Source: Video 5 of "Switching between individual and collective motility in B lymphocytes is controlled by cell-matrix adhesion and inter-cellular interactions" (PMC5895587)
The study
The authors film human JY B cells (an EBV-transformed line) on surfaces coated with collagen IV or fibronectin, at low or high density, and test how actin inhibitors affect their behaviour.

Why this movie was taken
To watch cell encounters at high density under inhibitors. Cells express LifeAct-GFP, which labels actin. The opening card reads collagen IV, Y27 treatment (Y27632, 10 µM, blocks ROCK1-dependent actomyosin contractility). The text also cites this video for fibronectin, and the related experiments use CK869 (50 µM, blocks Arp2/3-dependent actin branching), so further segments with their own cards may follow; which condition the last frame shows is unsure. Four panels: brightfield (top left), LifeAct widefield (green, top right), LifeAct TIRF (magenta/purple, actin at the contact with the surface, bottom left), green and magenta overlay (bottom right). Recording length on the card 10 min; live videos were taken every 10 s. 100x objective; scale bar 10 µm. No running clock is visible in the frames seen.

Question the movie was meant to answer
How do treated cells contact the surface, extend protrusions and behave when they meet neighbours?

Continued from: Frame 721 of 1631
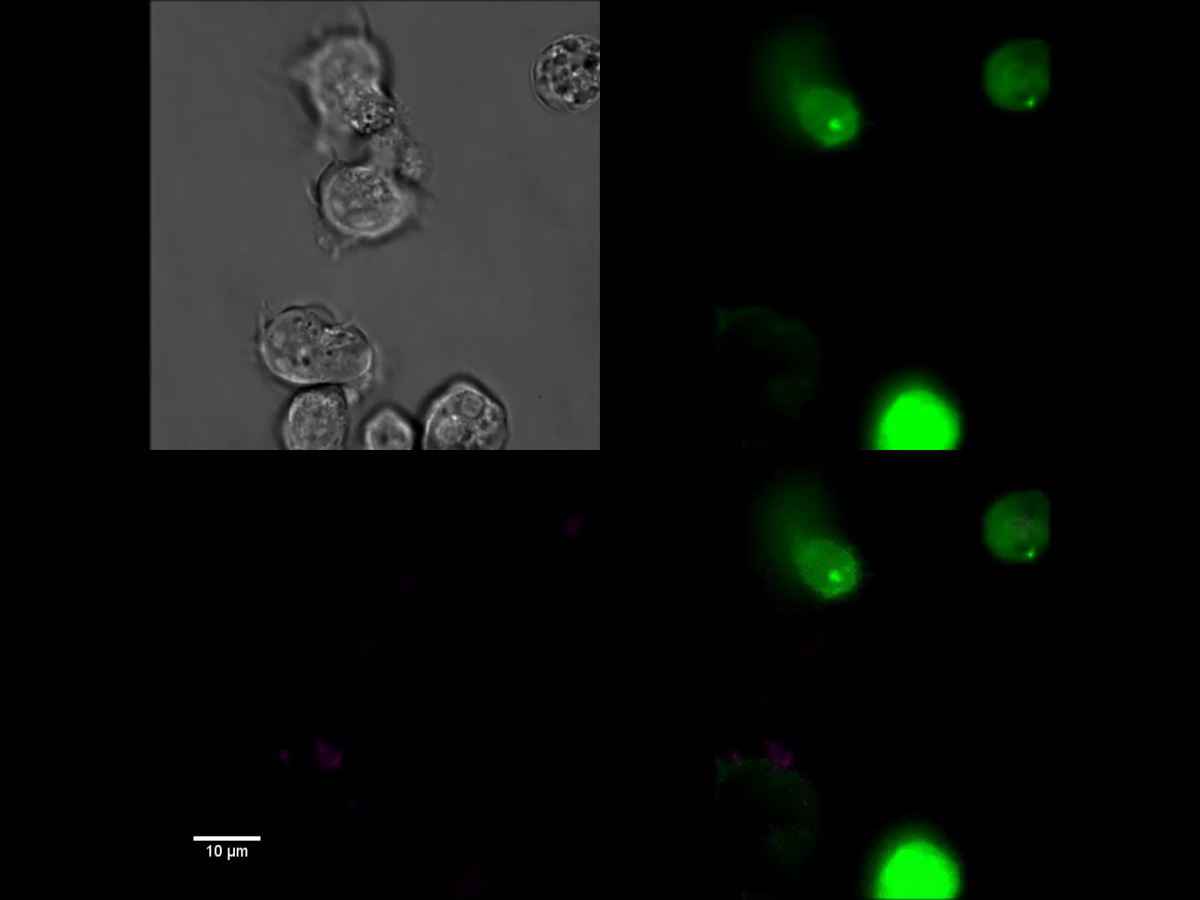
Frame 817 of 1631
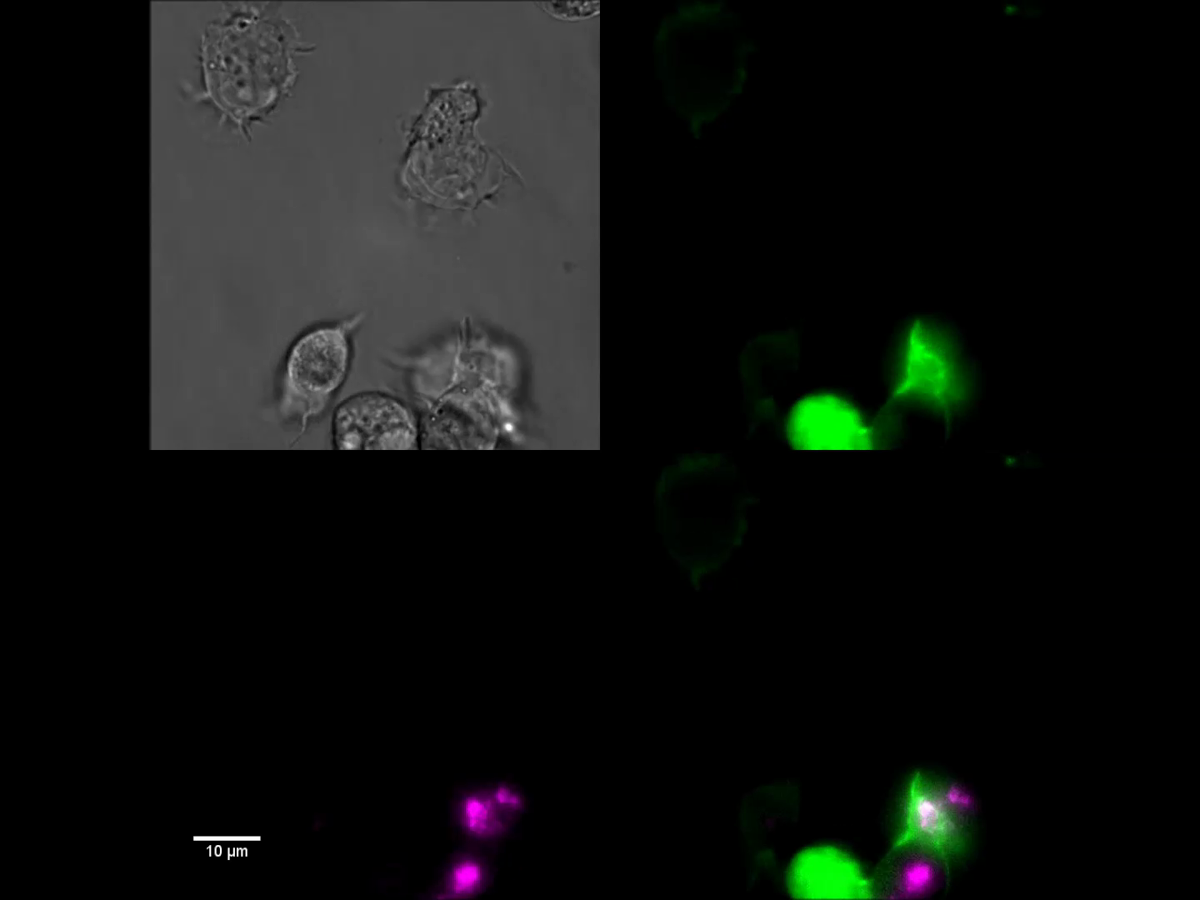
The CK869-treated cells now meet and part repeatedly, so their contacts look more reversible than the chain suggested. The chain breaks up: its upper, brighter cell moves out of the field, while the last touching pair separates and ends about 16 µm apart. Intact ROCK-driven contraction probably helps break these contacts, although weak matrix grip and drift may contribute. The small spindle cell likewise spreads against a strongly labelled round neighbour, then narrows away, keeping thin processes at both ends.

Broad fringed edges and spikes keep forming, so my expectation of mainly round cells was wrong: formins may sustain them, or Arp2/3 inhibition is incomplete. The separated cells spread with almost no TIRF signal, though weak labelling could hide contacts. Elsewhere footprints come and go, including a brief spiky one, before compact patches appear under an angular arrival and its adjacent, dimmer cell. The vacuolated cell keeps its shape and single LifeAct spot while it moves more than 10 µm out of the field, supporting poor health and passive displacement, so drift in this field is real.

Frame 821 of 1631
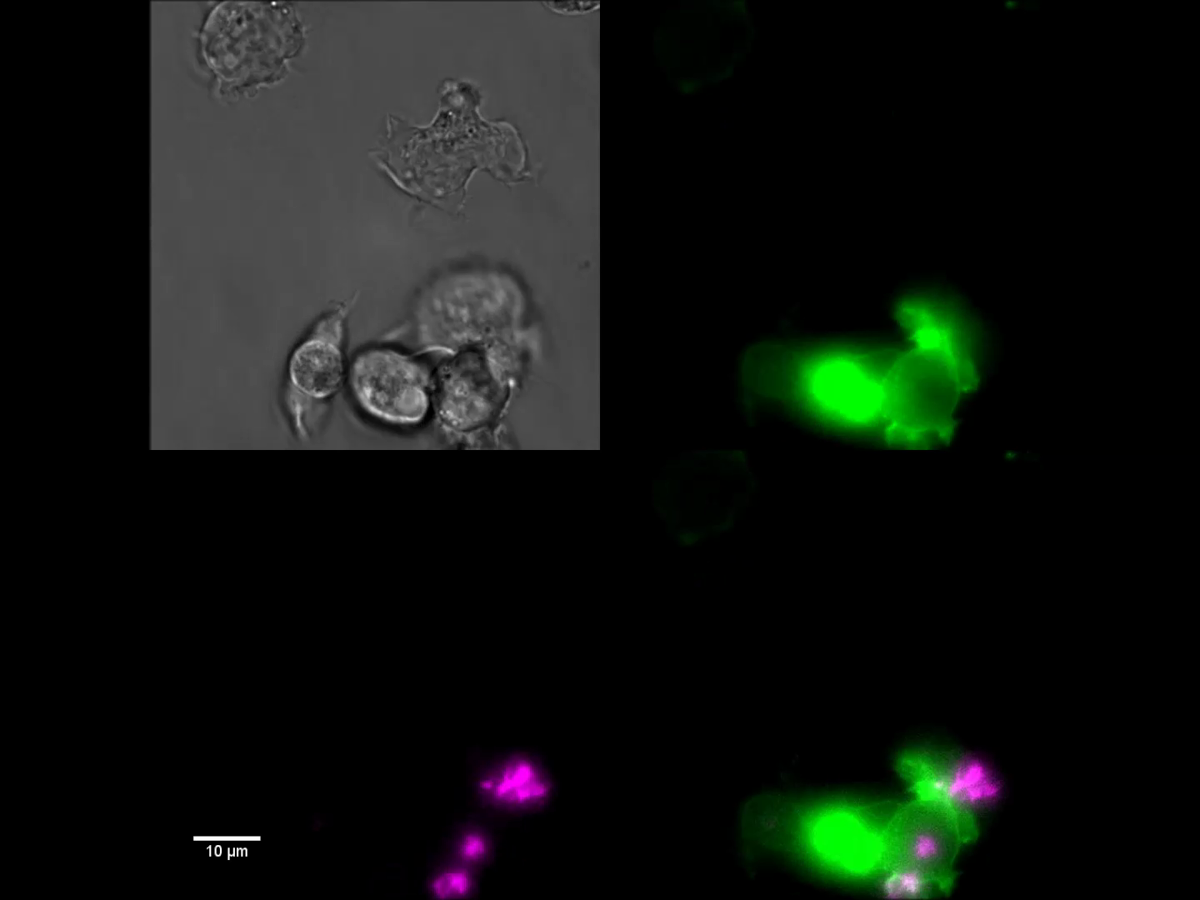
The CK869-treated cells keep crowding together, and contact doesn't stop them changing shape. The strongly labelled cell shifts about 7 µm and turns oval beside its dimmer neighbour, which moves the same way. That neighbour shows a LifeAct-lined cortex and a frilly protrusion on its far side. The patch beneath its body is probably the one seen under it before, carried along by several micrometres, which points to a loose grip; a second patch comes into view near the frill. Its actin therefore reaches the collagen, probably through unbranched filaments or residual Arp2/3 activity. If images are about 10 s apart, this group moves at roughly 40 µm per minute, too fast for ordinary crawling, so flow or jostling is likely.

The angular cell trades its pointed outline for a clumped tuft beneath a large, defocused body, and its footprint widens. That footprint sits beside the tuft, so its owner is uncertain.

Away from the group, the barely labelled granular cell left over from the chain spreads broad lobes to both sides without TIRF signal. Its former partner loses most of its long spikes and rounds up, so contraction or disassembly still works.

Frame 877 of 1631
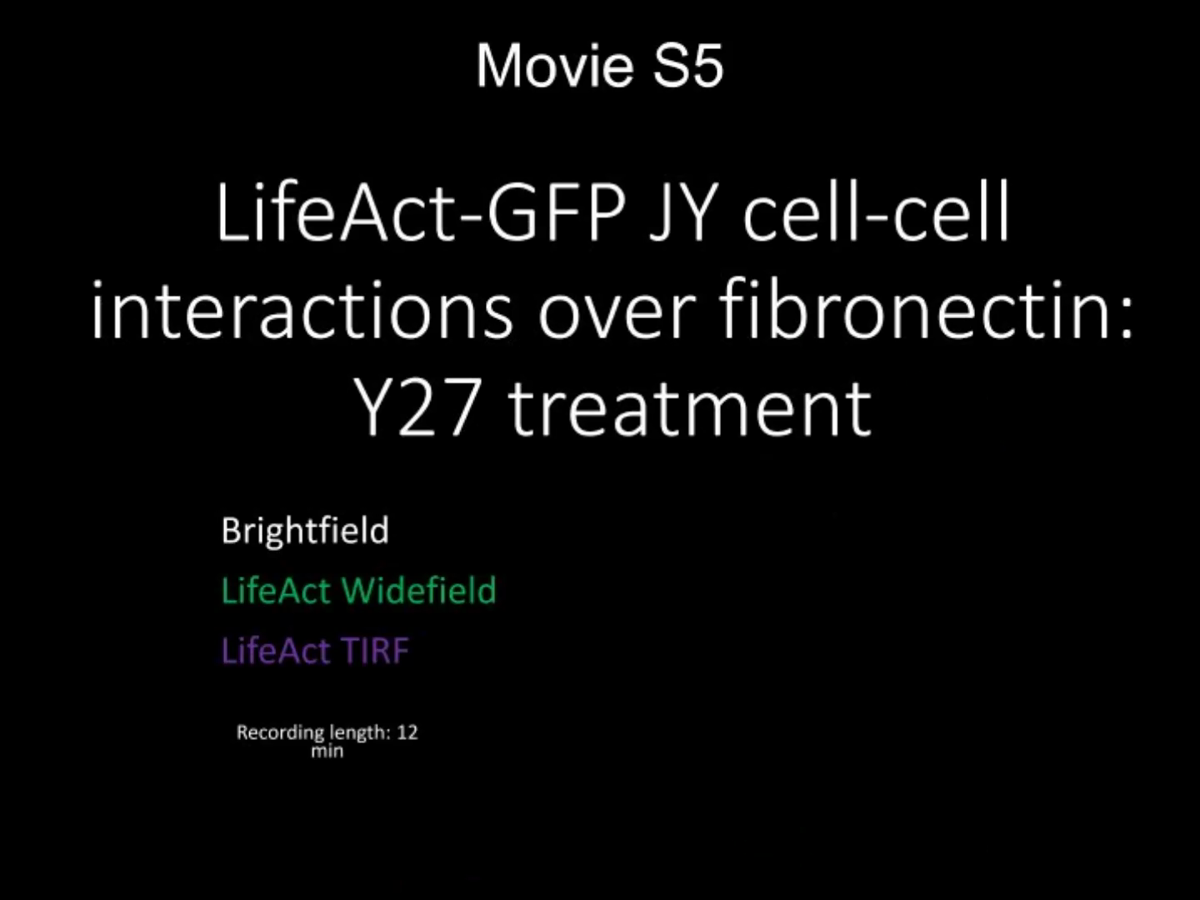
The CK869-treated cells end their segment still converting between broad and spiky shapes. The spindle cell withdraws both end processes, rounds up, sends out fine spikes and then tapers again, with hardly any TIRF contact. The granular cell gathers in its lobes and becomes rounder and spiky as it shifts away, so retraction persists while thin, probably formin-built protrusions remain. The large lifted cell comes into focus with a frilly edge and separates, yet the footprint beside it disappears, so focus alone doesn't show matrix grip. Under the neighbouring strongly labelled group another bright footprint, roughly 10 µm wide, persists for over a minute before shrinking. Later a strongly labelled round cell without TIRF signal sits beside a LifeAct-rimmed cell with an elongated footprint, which also nearly vanishes within a minute. Grip on collagen is thus real but brief; turnover at the field edge makes identities uncertain.

The card now returns to ROCK inhibition by Y27632, but on fibronectin, for 12 min. Lymphocytes commonly bind fibronectin through α4β1 and α5β1, whereas collagen IV engages mainly α1β1 and α2β1. If weak collagen receptor engagement limited grip earlier, footprints should probably broaden here; if they stay patchy, reduced contractility or clustering becomes likelier. No fibronectin-plated cell is visible yet.

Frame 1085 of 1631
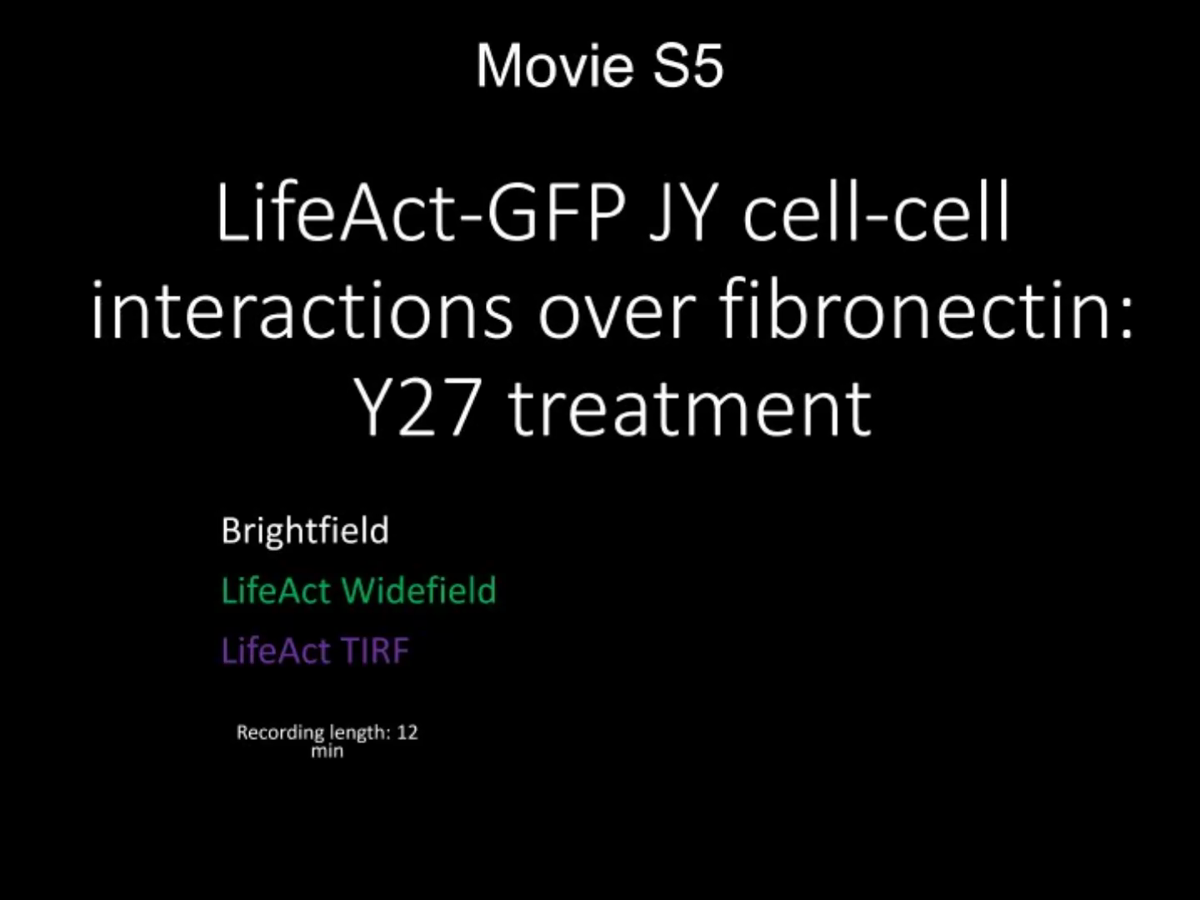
No fibronectin-plated cell has appeared yet: the same card for the Y27632, 12 min recording is still showing, so this interval says nothing about the cells' grip, protrusions or encounters. The prediction that footprints would broaden on fibronectin remains untested.

My earlier note on receptors needs refining: α4β1 and α5β1 are common lymphocyte fibronectin receptors, but other work on JY cells points to α4β7, which can bind fibronectin, particularly when activated. Broader footprints are therefore not guaranteed, since grip would probably depend on integrin activation as well as on the coating. If these cells do grip more firmly while ROCK is blocked, weak contraction should make anchored rears and retraction fibres more obvious. If they again hold mainly to neighbours, cell-cell adhesion would be the likelier dominant anchor.

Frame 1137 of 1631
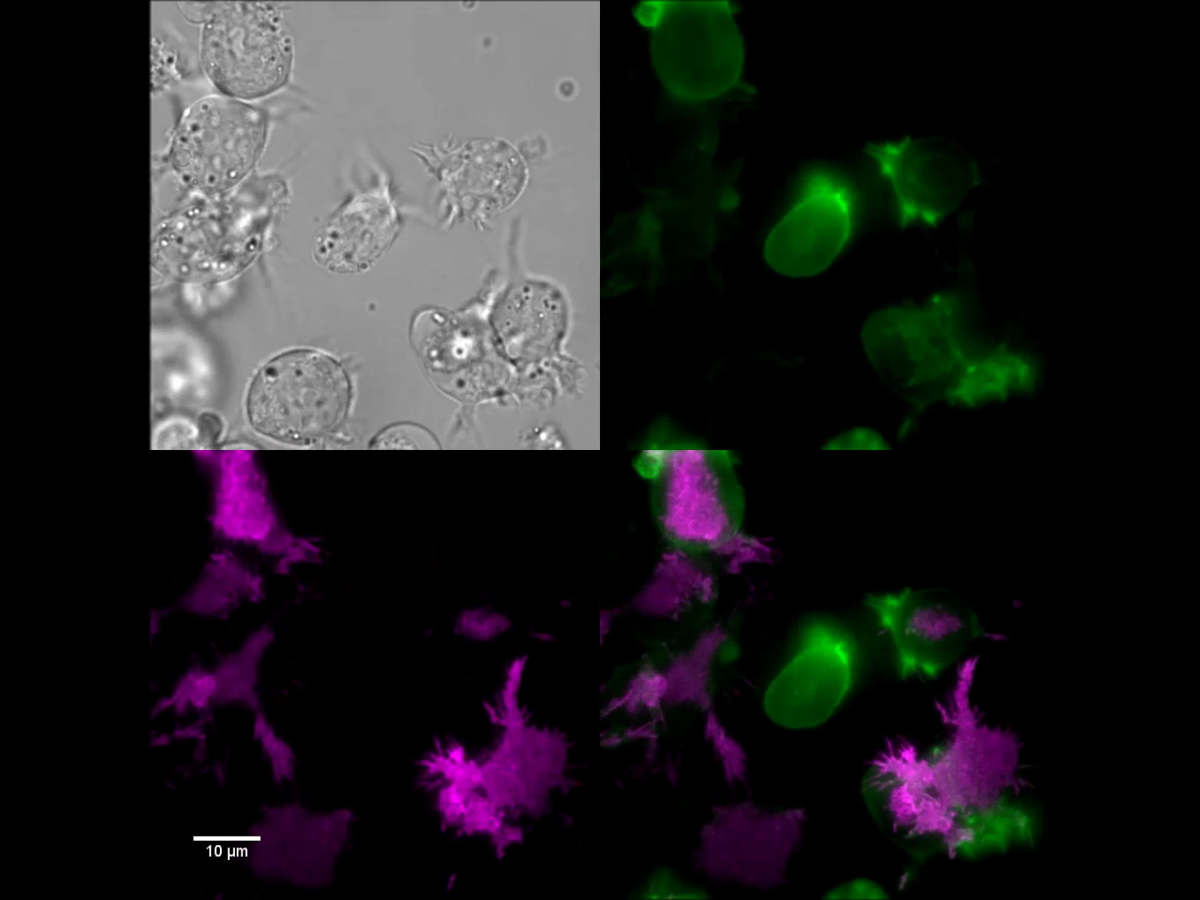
The ROCK-blocked cells grip fibronectin over broad, actin-rich footprints, supporting the prediction of stronger matrix engagement here than on collagen IV, though these are different fields. Footprints now extend beneath several cells, including a dim round one whose polygonal patch enlarges or comes into view as it shifts.

Grip isn't uniform. The small labelled cell beside the cluster loses a TIRF lobe near its front, rises out of focus and slides along its neighbours. It settles free of them, roughly 17 µm away, with a LifeAct-rich tuft but no visible footprint. Cell contacts are therefore reversible without ROCK activity; flow may help.

In the paired cells, one withdraws its frilly lobe as LifeAct builds at the opposite side, against its neighbour. That neighbour rounds up while their joint footprint and its long spike stay anchored, probably as retraction fibres. Bodies thus retract more easily than adhesions release, as weakened contractility would predict.

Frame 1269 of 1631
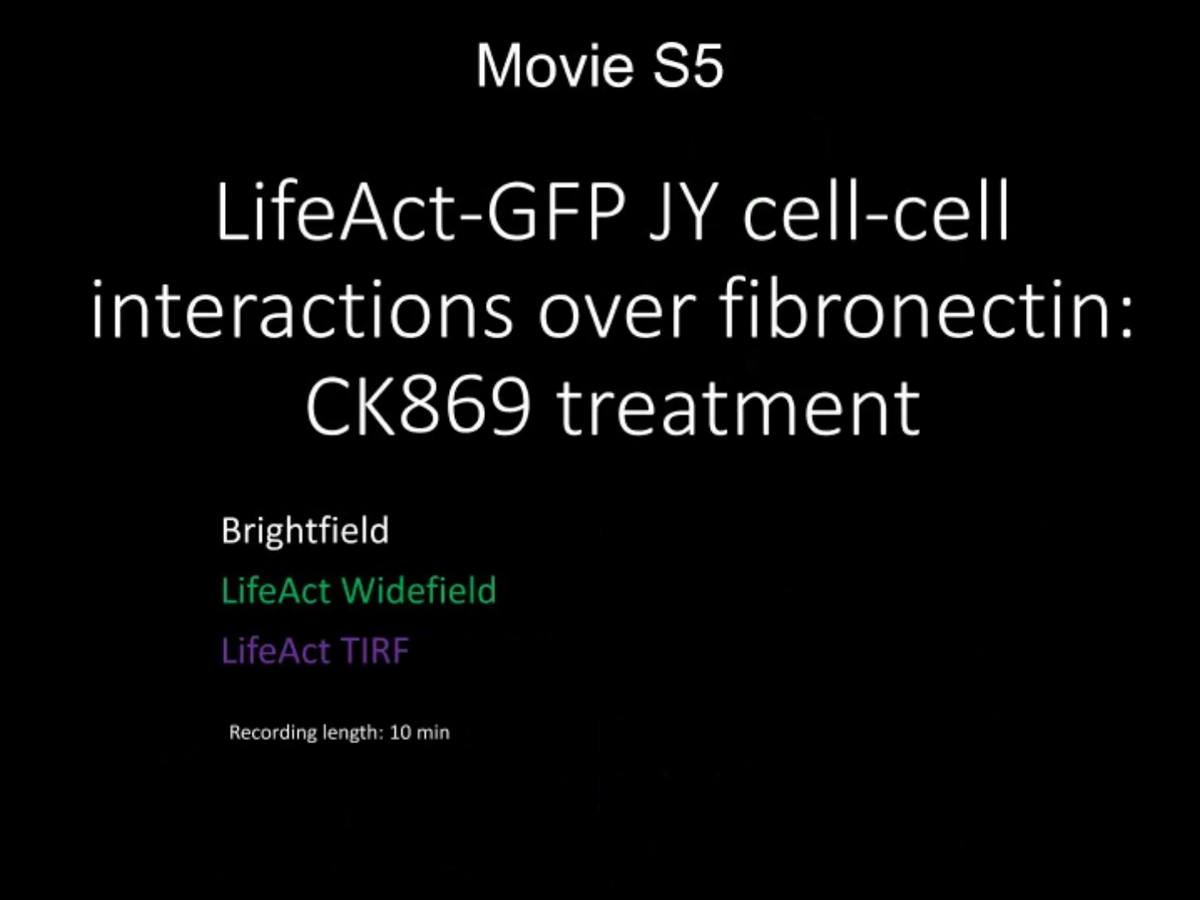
The ROCK-blocked cells exchange neighbours on fibronectin while their matrix anchors largely hold. The free labelled cell reaches its LifeAct-rich tuft to the spiky neighbour, then rounds up against it and rises out of focus. Its LifeAct-rich side then faces the cluster, where an anchored cell has extended branched processes. The two become bridged, and the labelled cell leaves its first partner and travels about 20 µm along that bridge onto the cluster, at roughly 5 µm per minute. Midway it sets down a weak footprint about 6 µm wide for around a minute, so it touches the fibronectin before losing contact again. Traction through neighbours probably moves it, helped by this brief grip, though flow could contribute. Once settled, it turns its LifeAct-rich side back outward.

The pair's nearer cell swings spiky, LifeAct-rich protrusions outward and gathers them into a blunt lobe touching the adjacent round cell, then pulls away and rounds up over a broad, actin-rich footprint. That contact was therefore temporary. The pair's footprint changes outline, but its long spike persists, supporting retained adhesions beneath movable bodies.

The new card switches to CK869 on fibronectin, 10 min: shrinking footprints would suggest that Arp2/3 supports spreading, while persistent ones would favour integrin grip with unbranched actin.

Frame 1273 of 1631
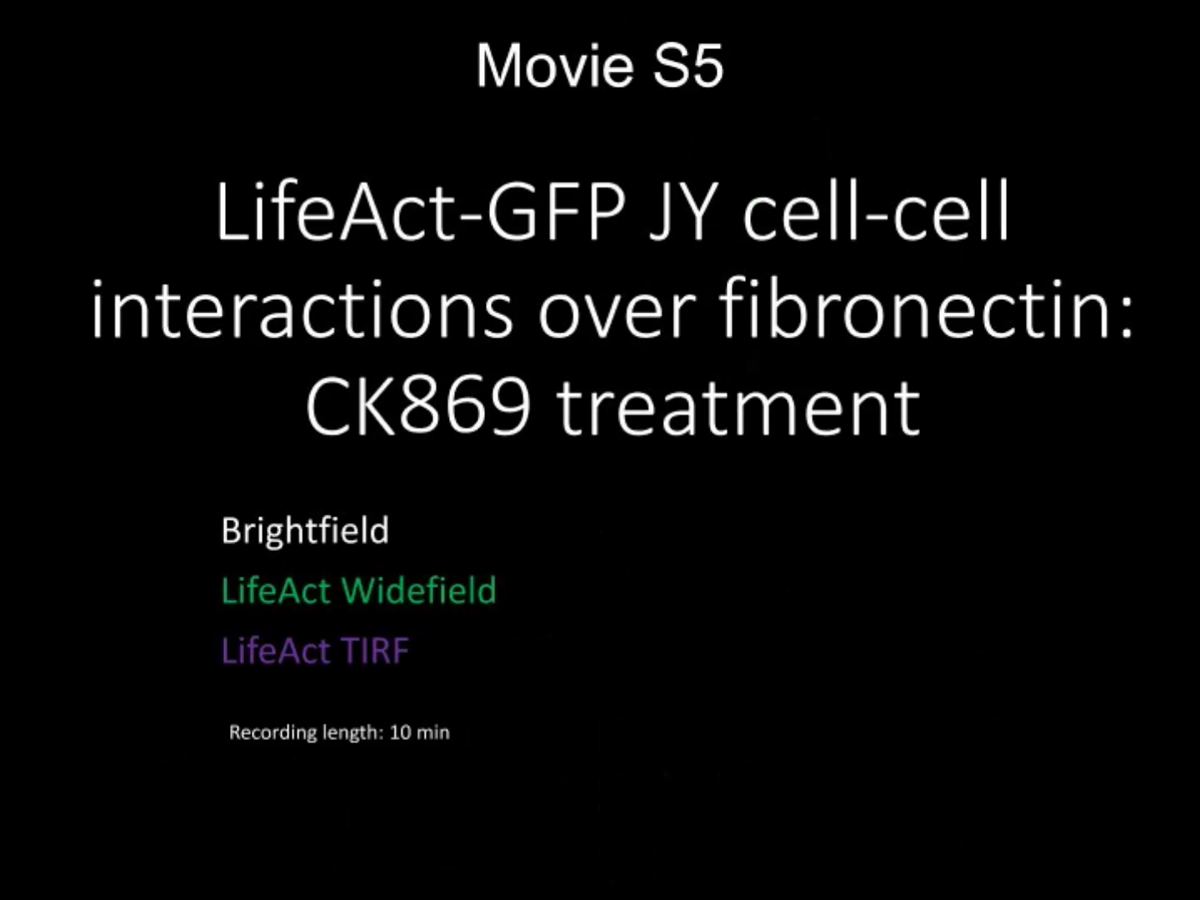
No CK869-treated cell on fibronectin is visible yet: the same card is still showing, so this interval adds no evidence about grip, protrusion or encounters, and the footprint prediction stays untested.

That prediction needs one refinement. Footprint size alone won't isolate Arp2/3's role, because CK869 leaves ROCK-driven contraction intact, and contraction could itself pull edges inward and shrink contacts. Small footprints would therefore fit either lost branched actin or unopposed contraction. Rear behaviour would be more telling: if the anchored spikes seen under ROCK block on fibronectin came from weak contraction, CK869-treated cells should probably release their rears more cleanly and leave fewer persistent TIRF remnants. If such remnants persist here too, strong integrin binding to fibronectin becomes the likelier cause. Either comparison will be between different fields, so it can only be suggestive.

